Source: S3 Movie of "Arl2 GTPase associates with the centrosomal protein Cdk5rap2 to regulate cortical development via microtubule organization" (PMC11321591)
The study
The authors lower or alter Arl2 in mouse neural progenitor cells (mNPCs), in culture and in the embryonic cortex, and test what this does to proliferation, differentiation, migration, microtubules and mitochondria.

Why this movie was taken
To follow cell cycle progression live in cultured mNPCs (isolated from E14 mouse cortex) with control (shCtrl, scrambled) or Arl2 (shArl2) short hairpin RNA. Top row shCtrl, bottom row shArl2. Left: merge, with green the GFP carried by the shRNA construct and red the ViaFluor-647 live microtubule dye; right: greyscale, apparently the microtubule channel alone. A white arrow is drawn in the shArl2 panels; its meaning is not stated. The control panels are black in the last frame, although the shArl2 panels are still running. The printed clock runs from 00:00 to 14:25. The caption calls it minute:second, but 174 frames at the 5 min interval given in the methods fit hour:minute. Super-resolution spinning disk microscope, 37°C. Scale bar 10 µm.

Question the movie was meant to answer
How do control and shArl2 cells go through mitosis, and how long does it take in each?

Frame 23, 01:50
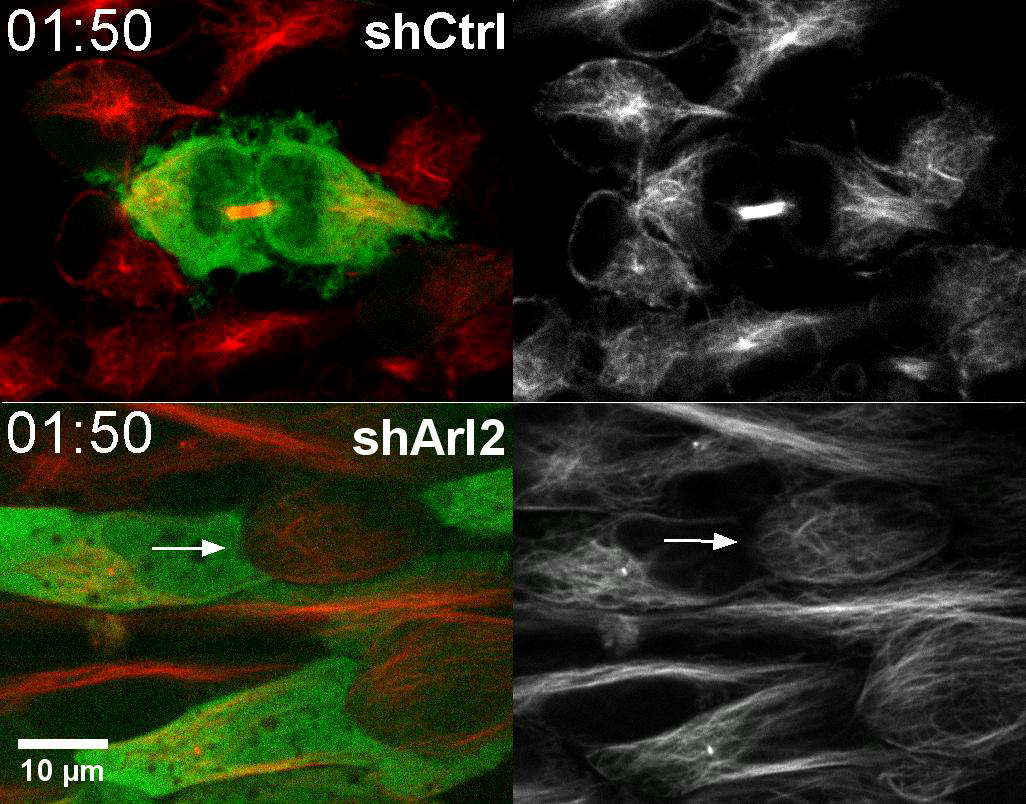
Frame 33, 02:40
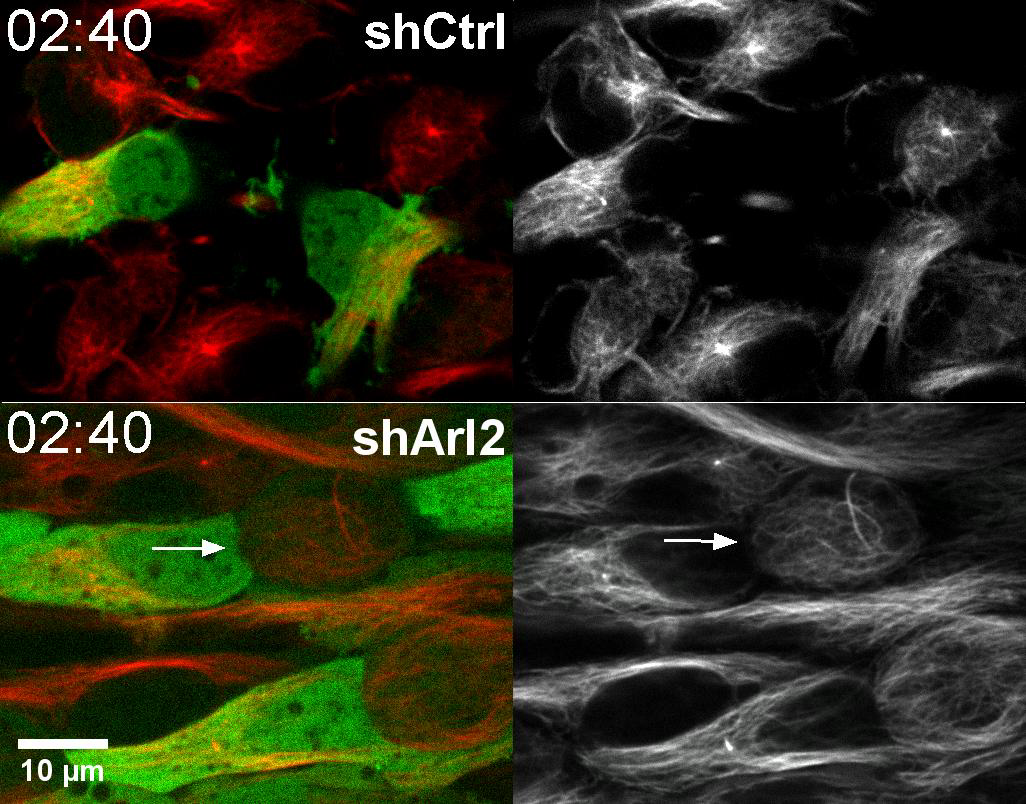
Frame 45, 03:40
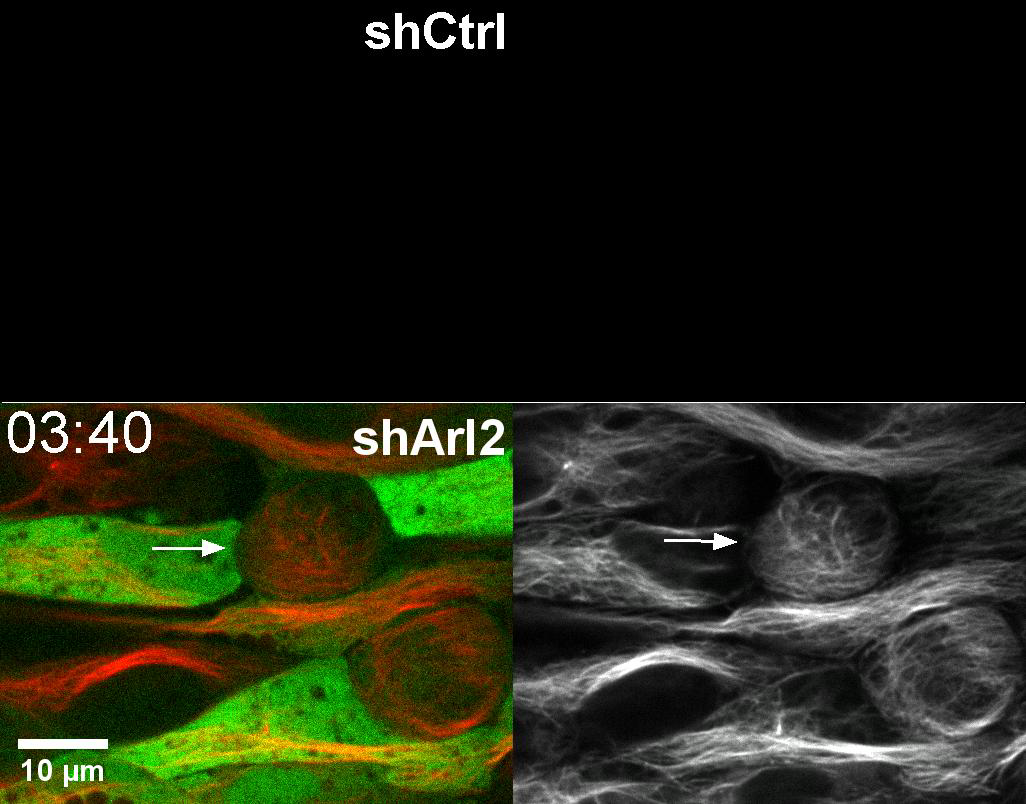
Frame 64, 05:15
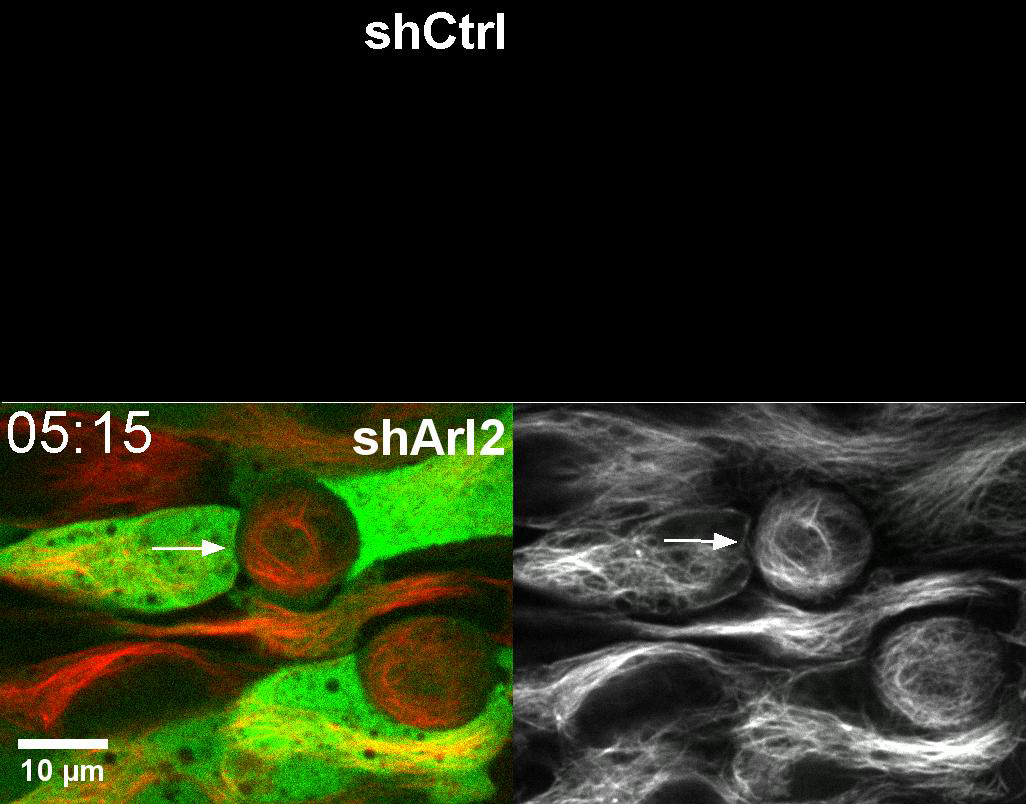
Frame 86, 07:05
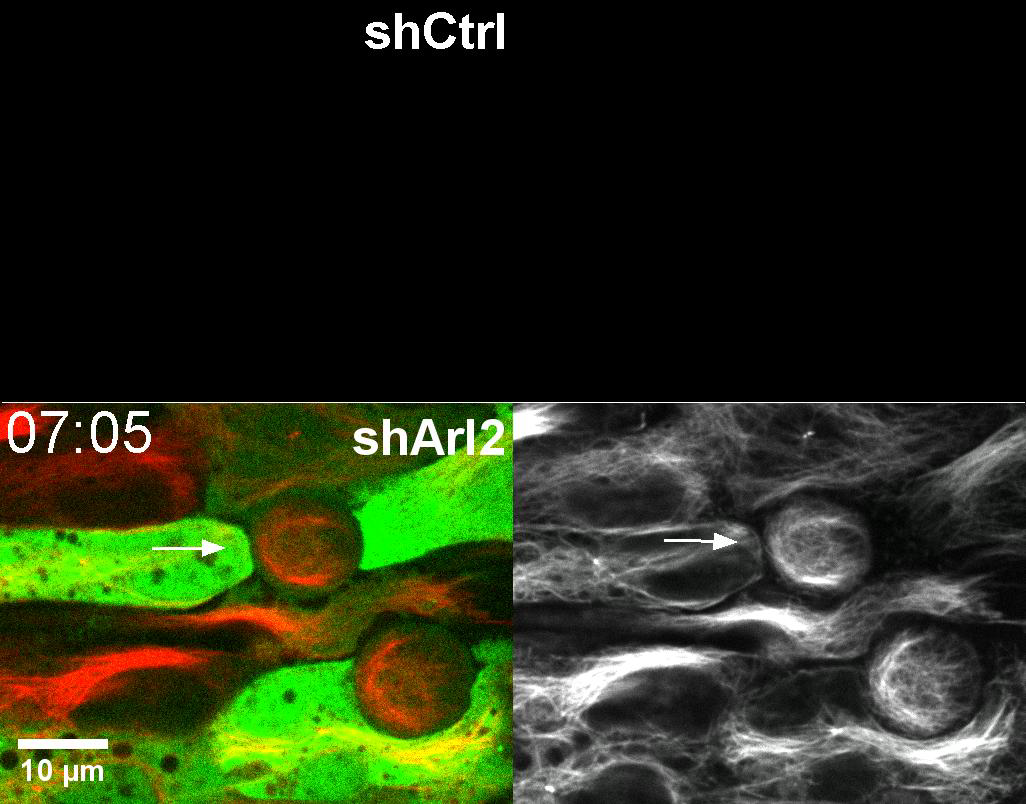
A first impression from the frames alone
A straight microtubule bundle appears to buckle, curl and become a closed ring as the cell rounds. Seen: scattered microtubules give way to one long straight bundle by 02:25 to 02:50. It is hooked into an arch at 03:15, short curved pieces and a small loop are present by 04:05, a peripheral arc at 04:30, and a nearly closed ring around a dim core at 04:55 to 05:20. The notes describe arcs and a ring but not this order. Inference: a long, stable bundle is bent by a shrinking cortex and coils much as a marginal band does in blood cells, so the rounding would be an interphase mechanical event and not a spindle defect. A ring passing around the nucleus, or different bundles crossing the focal plane at each time, could give the same sequence.

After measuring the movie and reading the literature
Microtubule bundles curl before and during cell rounding
In one cell of the Arl2-depleted field, bright microtubule bundles appear as rods, hooks, loops and a short-lived ring, but curled bundles are already present before the cell rounds and no single bundle can be followed from rod to ring.

The test that would decide this, following one bundle in three dimensions, cannot be run here: the movie is one optical plane every five minutes. Of two cells that round in the shArl2 field, one shows bright rods, hooks, loops and a ring; neither shows one bundle passing continuously from rod to ring.

The first reader saw a straight bundle buckle, curl and close into a ring as the arrowed cell rounded. The shapes are real. A bright bundle stays at one place from about 02:15 to 03:25, 7-10 µm long in the plane and then 11-13 µm with a steady hook. Arcs at 04:10-04:35 and a ring-like figure at 04:45-04:55 are plain. Stage jitter and repeated frames do not explain them.

The order fails on three points. First, curls come before the straight bundle: a C-shaped arc at 00:50, an arch at 01:00, a hook at 01:10 and a loop at 01:30, while the cell is still about 20 µm long or more. Second, the bundle hooks to the right at 02:45, looks straight for three frames, then hooks to the left at 03:05. By eye, the cell shortens from about 21 to 13 µm along its length, but the bundle lies across it, where width stays near 13 µm. Third, the rod is gone at 04:05 and a new arc starts elsewhere on the cortex five minutes later; the 'ring' at 04:50 is two overlapping arcs, and it gives way to branched and short bundles.

The best reading, for this one cell, is that a few long bundles move within an interphase-like network and take the shape of the boundary they meet. This is inference. Against it, the neighbour rounds without rods or rings, and curls occur when the cell is long. Real bending at 03:05-03:25 is likely, and partial continuity is not excluded. A dye effect also remains possible: brightness rises about fourfold in six hours, and paclitaxel gives microtubule rings round interphase nuclei, but the dye's chemistry was not verified. Any role of Arl2 is untested, since the control is filmed for three hours and follows no rounded interphase cell.

The paper uses this movie for mitotic duration. Fig 4A shows another shArl2 cell, rounded with short bright bundles, labelled metaphase and telophase. The nearest mechanical analogy, the platelet marginal band, is a ready-made ring that coils, the reverse. What is left as new is small: a live view of changing bundle shapes in one rounding progenitor. Z-stacks with a DNA label would settle it.

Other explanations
1. One bundle buckled by a shrinking cortex and coiled like a marginal band (about 10%). For: steady hook at 38-42, arcs and ring in the smaller cell. Against: loops at frames 11-20 before rounding; hook side differs between 34 and 38; the axis along the bundle hardly shortens; rod lost at 50 and arc begins elsewhere; 0 of 2 cells show continuity.
2. Different bundles entering and leaving the focal plane, with no real bending (about 12%). For: abrupt changes between 5-min frames. Against: hook steady over five frames (38-42).
3. Bundling caused or enlarged by the live dye or imaging (about 8%). For: panel brightness rises from 19 to 76 over frames 2-76, dye loading or display; paclitaxel gives microtubule rings round interphase nuclei (PMC12863304). Whether ViaFluor-647 is taxane-based was not verified; the search for it found nothing. Against: the control cell with the same dye divides, though filmed only 3 h; the neighbouring rounding cell lacks rods.
4. An abnormal or collapsed spindle (about 5%). For: the authors call such cells mitotic. Against: the dense network persists and no bipolar array is seen; without a DNA label this is not decisive.

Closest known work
Nearest opened: PMC12863304 (passages read): 5 nM paclitaxel gives dense bundled microtubule rings round the interphase nucleus with no obvious organising centre. Same: bundles and rings in interphase. Differs: drug, fixed fibroblasts, no rounding, no time course. Left as new: only the live sequence of changing shapes in one rounding progenitor.
PMC5860797 (passages read): platelet marginal band buckles and coils on activation, citing Diagouraga 2014 (PMC3897189, tried, not in the collection). Same: a bundle changes shape with its cell. Differs: a ready-made ring coils, the reverse of rod to ring.
PMC10165398 (abstract only): interphase cells round through adhesion loss and actomyosin; no bundle coiling in the abstract.
PMC4574351, PMC9818799 (abstracts only): Arl2 in tubulin assembly; no rings.
Eight searches found no rod-hook-ring sequence in a rounding progenitor; a weak negative, as several returned off-topic hits.

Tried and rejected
Automatic largest-ridge tracking mostly locked on to the bright neighbouring cell in frames 26-44 and was not used for lengths. Hand-seeded tracing replaced it; frames 13 and 18 traced the drawn arrow and were discarded. Stage jitter and repeated frames tested and rejected as the cause. Control interphase cells viewed: curved peripheral microtubules round dark bodies occur there too, but no rounded interphase cell is followed, so this is not a fair negative. Merge panel checked: the same arcs appear in red there, as expected for one channel.

